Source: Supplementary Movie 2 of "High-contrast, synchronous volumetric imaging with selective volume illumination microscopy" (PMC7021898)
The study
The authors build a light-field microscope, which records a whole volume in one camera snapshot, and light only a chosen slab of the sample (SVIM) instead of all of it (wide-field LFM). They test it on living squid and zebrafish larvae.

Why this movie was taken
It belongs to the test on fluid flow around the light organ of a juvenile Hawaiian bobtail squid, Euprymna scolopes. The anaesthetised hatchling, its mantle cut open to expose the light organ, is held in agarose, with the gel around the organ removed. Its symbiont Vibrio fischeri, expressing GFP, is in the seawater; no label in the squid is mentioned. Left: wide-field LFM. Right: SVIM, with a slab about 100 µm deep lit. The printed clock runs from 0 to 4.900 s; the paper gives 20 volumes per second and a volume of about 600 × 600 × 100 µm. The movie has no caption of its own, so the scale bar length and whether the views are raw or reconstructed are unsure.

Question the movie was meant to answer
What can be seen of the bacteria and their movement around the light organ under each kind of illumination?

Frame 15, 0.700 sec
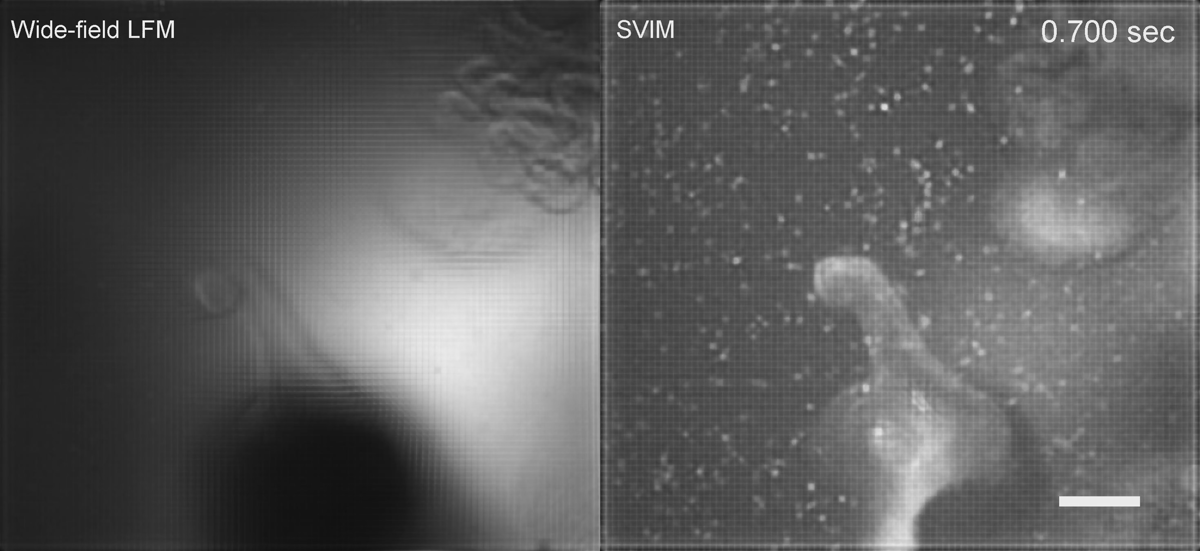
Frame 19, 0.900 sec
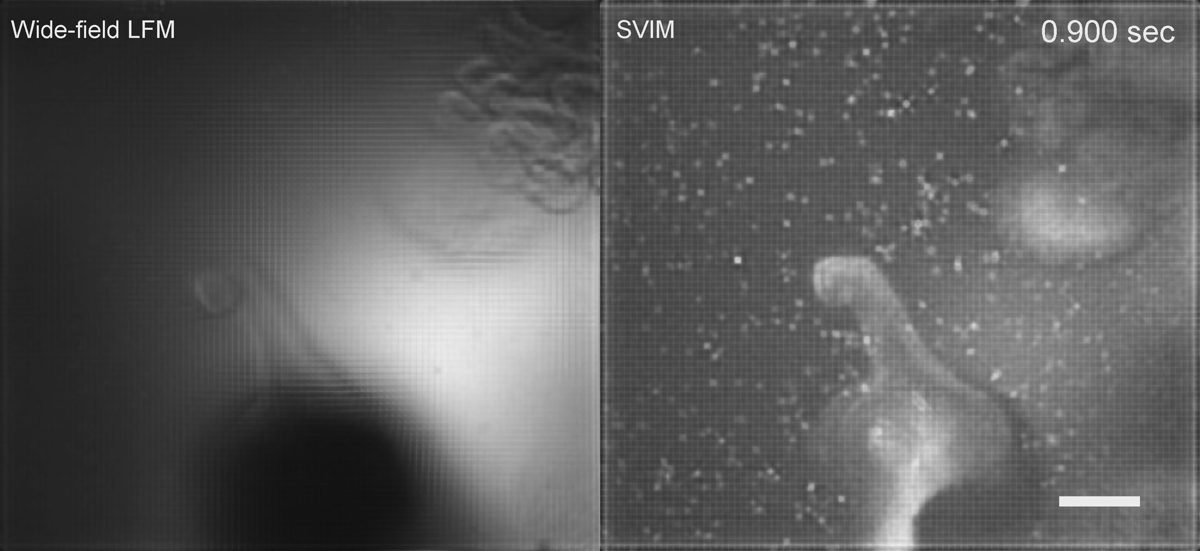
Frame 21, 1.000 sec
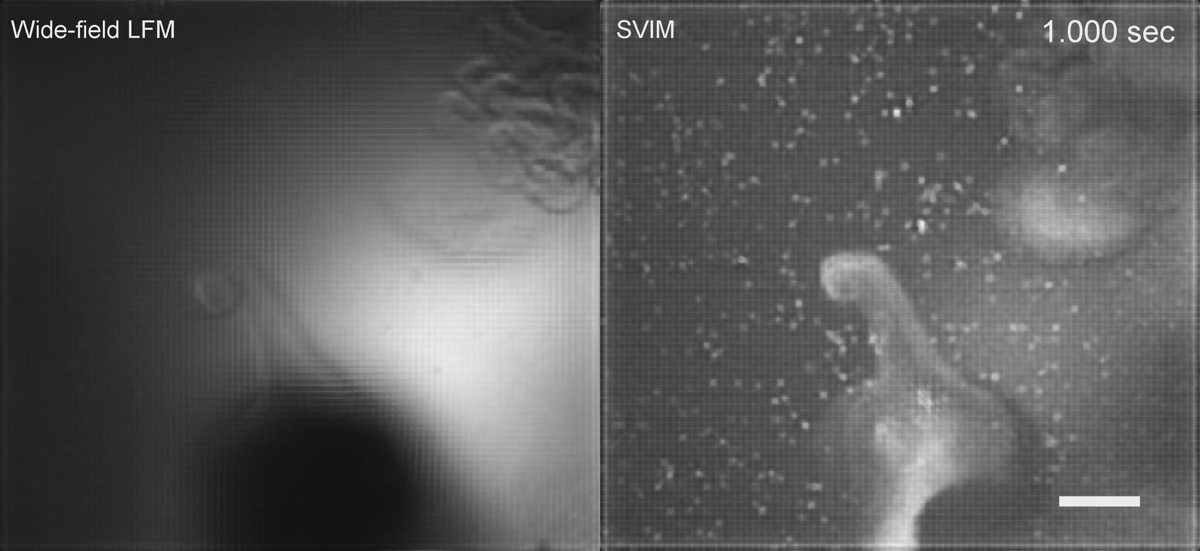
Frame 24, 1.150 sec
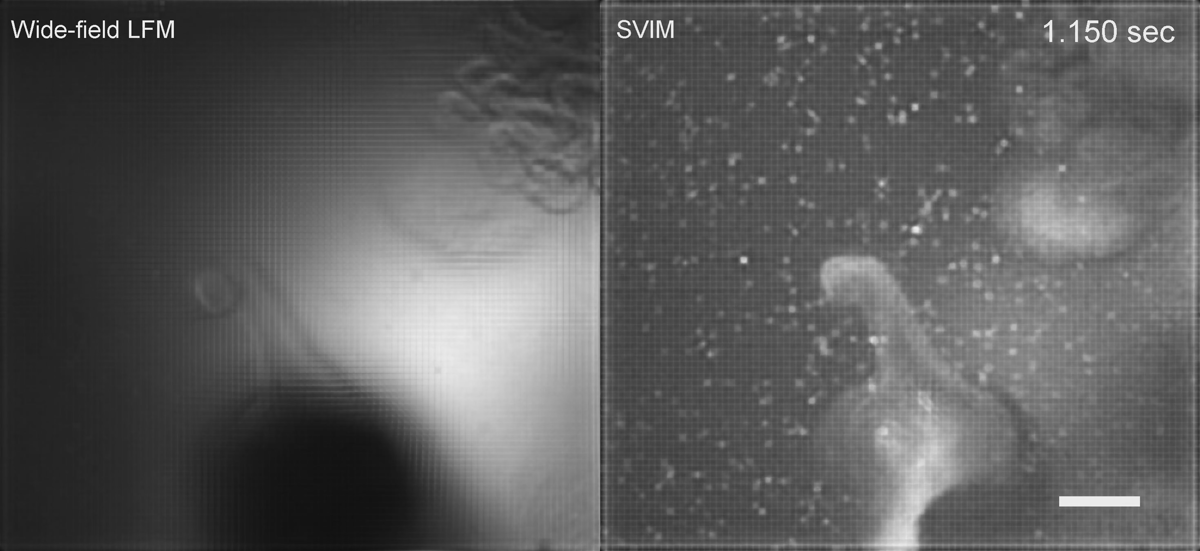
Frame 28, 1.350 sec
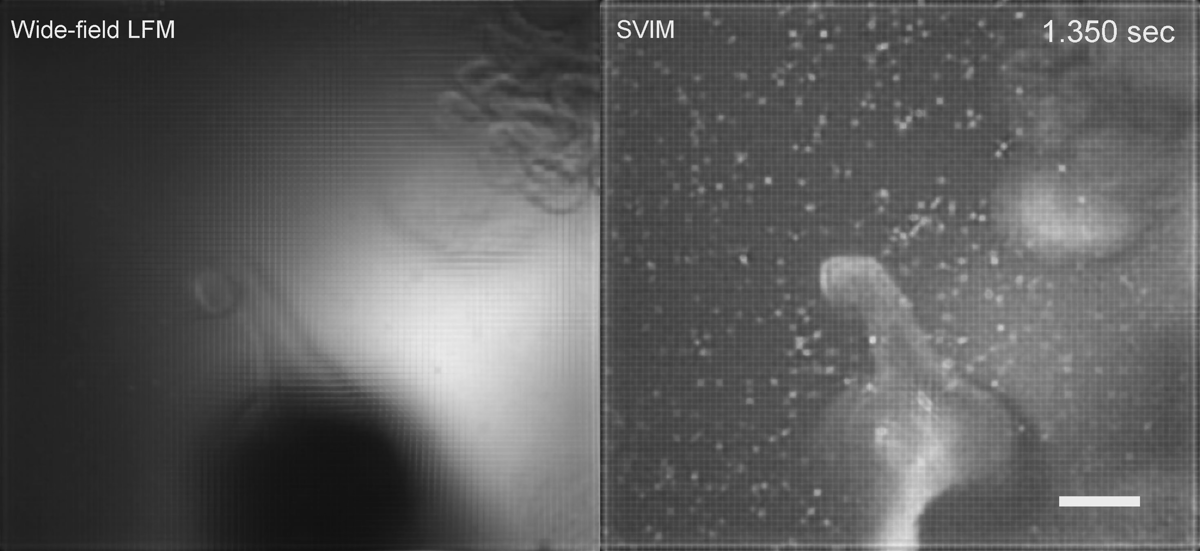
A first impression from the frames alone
The near current stalls while the far eddy keeps its pace, which viscous flow from a single driver would not readily allow. In both jerks, V. fischeri beside the arm drop to a quarter of their speed or less while the eddy beyond the tip hardly changes. Water at this scale has almost no inertia: momentum diffuses across about 200 µm in roughly 0.04 s, so an eddy driven only by this arm's cilia should also falter within a frame or so. Two readings follow by inference. Either the eddy has another driver, such as a second appendage or other ciliated tissue outside the lit slab, or the cilia never stop and the arm's own motion locally cancels the inflow. The swing, about 9 µm in 0.1 s, is close to the inflow speed and opposite to it.

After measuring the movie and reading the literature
Squid's rhythmic body jerks briefly cancel bacterial currents
In one recording of one squid, the light organ jerked sideways eight times, about every two seconds, and moved nearby water with it, briefly cancelling much of the steady current that carries bacteria past the organ while the outer stream went on.

What cannot be tested comes first. Cilia are not visible, motion in depth is projected away, and Movies 1, 2 and 3 are one recording of one anaesthetised, opened squid. What follows describes eight jerks in that animal.

The bacteria trace a steady current: in from the right at up to about 150 µm/s, out through the hollow on the left, with a slower eddy beyond the arm's tip. In both jerks of Movie 2 the current beside the arm slows sharply for about three frames. The raw Movie 1 is three times longer and shows eight jerks, 1.65 to 2.25 s apart. Flow falls below its quiet range in 8 of 8 at far right and in 8 of 8 on the left, but in only 4 of 8 on the convex flank, where measurement is noisier. The stall is real; its depth varies.

The statement about the far water is right for part of it. The middle of the eddy and the outermost stream stall in 0 of 8 jerks. But inflow above the tip stalls in 5 of 8, and the nearly still core of the eddy is pushed sideways in 8 of 8. So the disturbance reaches the eddy within about a frame, and viscous flow is not contradicted.

A pause in beating cannot move water that was hardly moving, while a push by tissue can. Slow water moved with the arm in 8 of 8 jerks (eddy core) and 7 of 8 (lower left), and far-right water gained a component across its usual direction in 8 of 8. Subtracting the arm's own step restores mean speed to 0.94, 1.00 and 0.79 of quiet on the flank, left and far right. A linear fit on early jerks predicts later ones with r of 0.74 to 0.86 near the organ. The reader's second reading, local cancellation by the organ's motion, is thus well supported.

Three measurements go against the arm as sole mover. Far-right water leads it slightly. Subtraction leaves that region at 0.79. A speed-up before the stall occurs in 5 of 8 jerks above the tip and 6 of 8 in the eddy, but in 0-1 of 8 beside the arm. Other tissue, perhaps mantle or body wall, probably moves too; that is inferred.

The first reading, another driver for the far stream, is plausible because steady speed rises to 86 µm/s at the top edge, away from the tip. The stall does not prove it.

The source paper pools tracks over time and does not report jerks. PMC9632347 already remarks that appendage movements and respiration perturb the streamlines. New here are only the timing and size. High-speed imaging of the cilia would settle whether they also pause.

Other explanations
(a) Arm cilia pause. For: near flow falls on both sides, and far-right speed stays at 0.79 of quiet after subtracting the arm step. Against: a pause should leave slow water still and give no crosswise flow; slow water moves in 8 of 8 (core) and 7 of 8 (lower left), crosswise flow appears in 8 of 8, and subtraction restores 0.94-1.00 on the flank and left. Main cause 0.07; a partial pause alongside is not excluded. Direct test (high-speed imaging of cilia) cannot be run here.
(b) Separate driver for the far stream. For: between x 110 and 250 px steady speed rises from 20-30 µm/s near y 250 to 86 µm/s at the top edge, away from the tip; middle and outermost stream stall in 0 of 8 jerks; two appendages plus a ciliated ridge per side are known. Against: the source is outside the view and was not seen. About 0.6 true; not required by the stall.
(c) Eddy in a separate depth layer. Against: rough colour decoding of Movie 3 gives overlapping 10th-90th percentile depths (0-84 µm right flank and far stream). For: water above the tip is deeper (median 63 v 22-30 µm). About 0.05.
(d) Artefact. Stage shift, repeated frames or mis-tracking. Against: outermost stream has no net shift, tissues move differently, no repeats, raw Movie 1 agrees. For: lenslet pitch quantises tissue shifts. About 0.03.

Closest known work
Nearest opened: PMC9632347 (passages). Same organ and species. It gives two appendages plus a ciliated ridge per side, cilia-made vortices, Stokes flow at Re about 1e-4, ventilation bringing water in, and says streamlines are perturbed by spontaneous appendage movements and by bulk transport from respiration. Same: the mechanism, stated qualitatively. Left as new: timing, size, spatial decay and vector cancellation of such perturbations over 8 jerks in one animal.
PMC7021898 (source, opened): same recording, steady flow only.
PMC5594677 (a guessed id for the 2017 squid cilia-flow paper) was not in the open collection, so that work is known only through PMC9632347 and may hold more.
PMC6417731 (abstract opening only): muscle moves arms and redirects ciliary currents in seastar larvae; related principle.
PMC5531833 (abstract opening only): coordinated ciliary arrests in Platynereis; the rival mechanism.

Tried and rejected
First FFT registration failed on a library keyword; rewritten. Speed ratio along the steady flow misleads in slow water; replaced by vector changes. Net carried distance per event on the convex flank in Movie 1 is noisy (-2.3 to 20.2 px); not used. My first argument that the surge reflects the arm's small leftward step was dropped: the per-event count shows the surge mostly away from the arm. Patch tracking of gill-like tissue locks to the lenslet pitch; amplitudes not relied on. Eddy-core ratios are meaningless because its base speed is near zero. A Stokes model was not fitted: tissue geometry in depth and moving boundaries outside the slab are unknown.

